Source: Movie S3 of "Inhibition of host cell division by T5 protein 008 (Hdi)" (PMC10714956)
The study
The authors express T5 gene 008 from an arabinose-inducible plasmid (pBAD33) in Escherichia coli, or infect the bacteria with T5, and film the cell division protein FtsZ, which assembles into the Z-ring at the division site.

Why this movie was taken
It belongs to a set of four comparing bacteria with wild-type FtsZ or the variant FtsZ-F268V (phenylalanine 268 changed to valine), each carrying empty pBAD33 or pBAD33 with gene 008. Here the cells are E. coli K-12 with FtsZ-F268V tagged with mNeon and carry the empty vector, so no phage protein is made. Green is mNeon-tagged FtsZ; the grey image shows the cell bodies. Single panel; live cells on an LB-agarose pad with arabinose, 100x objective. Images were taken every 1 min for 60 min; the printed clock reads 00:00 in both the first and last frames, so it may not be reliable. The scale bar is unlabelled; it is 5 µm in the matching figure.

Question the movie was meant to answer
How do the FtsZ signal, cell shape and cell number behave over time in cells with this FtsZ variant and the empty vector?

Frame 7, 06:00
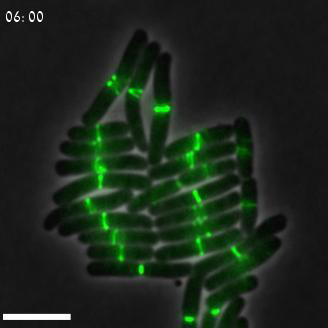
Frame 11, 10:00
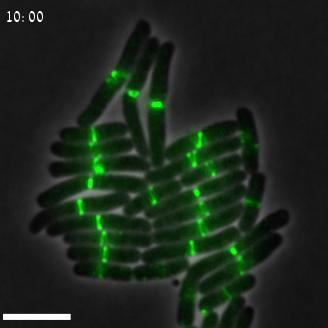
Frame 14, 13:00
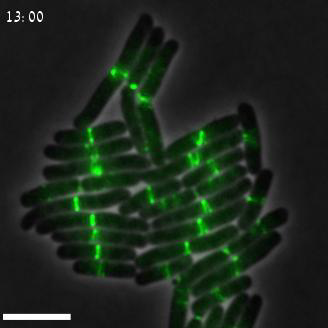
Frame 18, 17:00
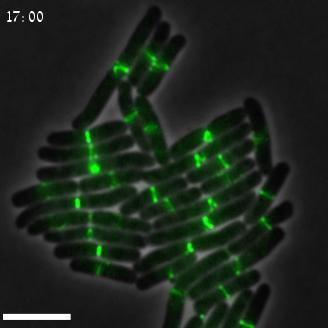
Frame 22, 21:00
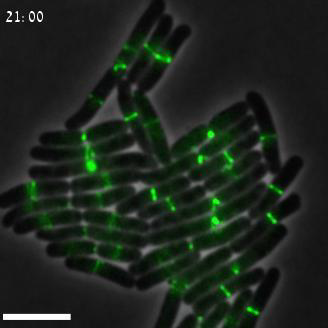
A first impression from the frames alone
A large rounded FtsZ mass at mid-cell fails to divide the cell, and bands appear in the halves only as the mass disperses. Seen: by about 08:00 the mid-cell clusters merge into a body nearly as wide as the cell, the brightest structure in the colony. It rounds to a ball by about 29:00, shrinks, and is gone by 40:00. No boundary forms, and the rod grows from about 6 to 15 µm or more (if the bar is 5 µm). Weak bands appear in both halves only around 40:00, and FtsZ later returns near the middle. Known: FtsZ filaments bundle, and excess or abnormal bundling can block division. Inference: the mass may be over-bundled FtsZ that neither treadmills productively nor recruits the septal enzymes. It may also act as a sink that keeps other sites below the assembly threshold until it dissolves. Neighbours divide normally, so this is a single-cell state rather than a field-wide effect.

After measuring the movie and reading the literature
One bacterium's clumped FtsZ and failed division
In one bacterium of a control movie the division protein FtsZ gathers at mid-cell into a bright ball, the cell grows to nearly three times its starting length without a visible division, and as the ball fades FtsZ appears weakly in both halves and later near the old site; whether the ball caused the failure is untested.

Nothing in this movie can test cause: that needs a membrane dye, FtsZ recovery after bleaching, a late divisome marker and matched counts. What follows is a description of one cell.

E. coli divides where FtsZ condenses into a narrow ring. In this control movie, with FtsZ-F268V and an empty plasmid, the paper reports distinct rings and normal division. Of four left-stack rods examined, three divide and the third does not.

That rod starts with loose FtsZ clusters at mid-cell, like its neighbours. They gather into a body that is the strongest FtsZ peak of the field in 6 of 6 sampled frames from 13 to 26. It is not exceptional between movies: peaks elsewhere stand as far or further above their medians. The second rod's cluster touches it, so early views mix two cells; from frame 30 the ball lies in the third rod alone. Relative to the fading field its signal falls about eighteen-fold between frames 26 and 41, with a small rise at frame 36, so it really disperses. Its earlier rise is less certain because of saturation and the neighbour's light.

The rod lengthens from 5.3 to at least 16 µm of traced length, with no boundary visible where neighbours show gaps. Weak bands appear in both halves from about frame 33, earlier than first described, and do not divide the cell by frame 61. FtsZ is again near the middle at frames 57-61. The touching second rod also divides late, so the disturbance may not be confined to one cell.

The proposed mechanism gains little support. Of three rounded FtsZ bodies whose outcome could be followed, only this one goes with failed division; another sits at a site that divides, and a third lies near the end of an S4 cell that appears to divide at its normal ring. Wild-type FtsZ with empty vector also contains long undivided cells without a ball, so nothing ties the event to F268V. Flank FtsZ is close to that of undivided neighbours with ordinary rings, apart from one lower value at frame 13, and FtsZ outside the mass does not rise steadily as the mass disperses. A special sink is therefore not shown; FtsZ leaving mid-cell before assembling in the halves is the ordinary order.

The matching figure shows this field unmarked. The nearest paper opened, on lambda Kil (PMC3961180), describes broad unproductive FtsZ foci in filaments when ring formation is inhibited. What remains new is one such event in an untreated F268V cell, followed through its dispersal: a real but single and unexplained case of a known kind.

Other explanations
1. Division stalled for another reason (late divisome, DNA damage, light or plasmid stress) and the clump is a consequence, about 30%. For: S1 holds long undivided cells without such a ball, by eye. Against: the clump is present by frames 9-13, when the rod is still 7.0-7.6 µm; this order does not prove cause. No stress marker exists.
2. An F268V-specific bundling defect, about 7%. For: the paper cites lower GTPase activity for F268C, not F268V. Against: 3 of 4 left-stack rods divide; S1 with wild-type FtsZ also shows an abnormal FtsZ arc and filaments; the paper reports similar lengths for the two F268V groups. Rates per division were not counted.
3. Two ordinary rings in touching rods seen as one, about 5%. Partly true until about frame 28 (rod 2's cluster); from frame 30 the ball lies in rod 3 with a separate faint rod 2 band. No focus stack exists.
4. Bleaching, saturation, display or mis-tracking, about 3% as the whole story. Rank and field-normalised loss argue against bleaching; saturation hides structure; the left pole is out of view late.

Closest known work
Nearest opened: PMC3961180 (passages). Lambda Kil in E. coli gives 'broad, unproductive FtsZ foci' along filaments, called typical when FtsZ ring formation is inhibited; it also notes F268C (ftsZ114) resists MinC and SulA. Same: non-productive FtsZ foci with filamentation. Left as new: one untreated F268V cell, a single mid-cell body, followed through dispersal.
PMC9372555 (passages opened): K-12 FtsZ-mNeon shows a single ring normally and multi-ring filaments with Kil or phage. Differs: inhibitor present, no transient mid-cell ball in the passages read.
Abstracts only: PMC5587298, excess ZapC gives faulty FtsZ rings and a division block; PMC9233674, unstable repositioning rings in filamenting uropathogenic E. coli; PMC5061873, filaments resume division after FtsZ returns; PMC7078482, B. subtilis polar rings disassemble as mid-cell rings accumulate.
Ten searches found no report of this exact sequence; the search covers titles and abstracts of open papers only.

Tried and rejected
Two-rod overlap as the full explanation: rejected from frame 30, partly true earlier. Bleaching as the cause of disappearance: rejected. Sink stronger than an ordinary ring: not supported. Uniqueness of the ball: rejected, others in the right stack and S4. Exceptional brightness: true in this field only, not across movies. Peak roundness: too blurred and saturated to use. My earlier draft said 7 of 7 frames at rank 1 (it is 6 of 6), 'at least three times' its length (nearly three) and that retained signal argues against an inert clump (withdrawn: saturation and rod 2's cluster). Not done: count of masses per division, calibrated septum score, opening S5 and S6.

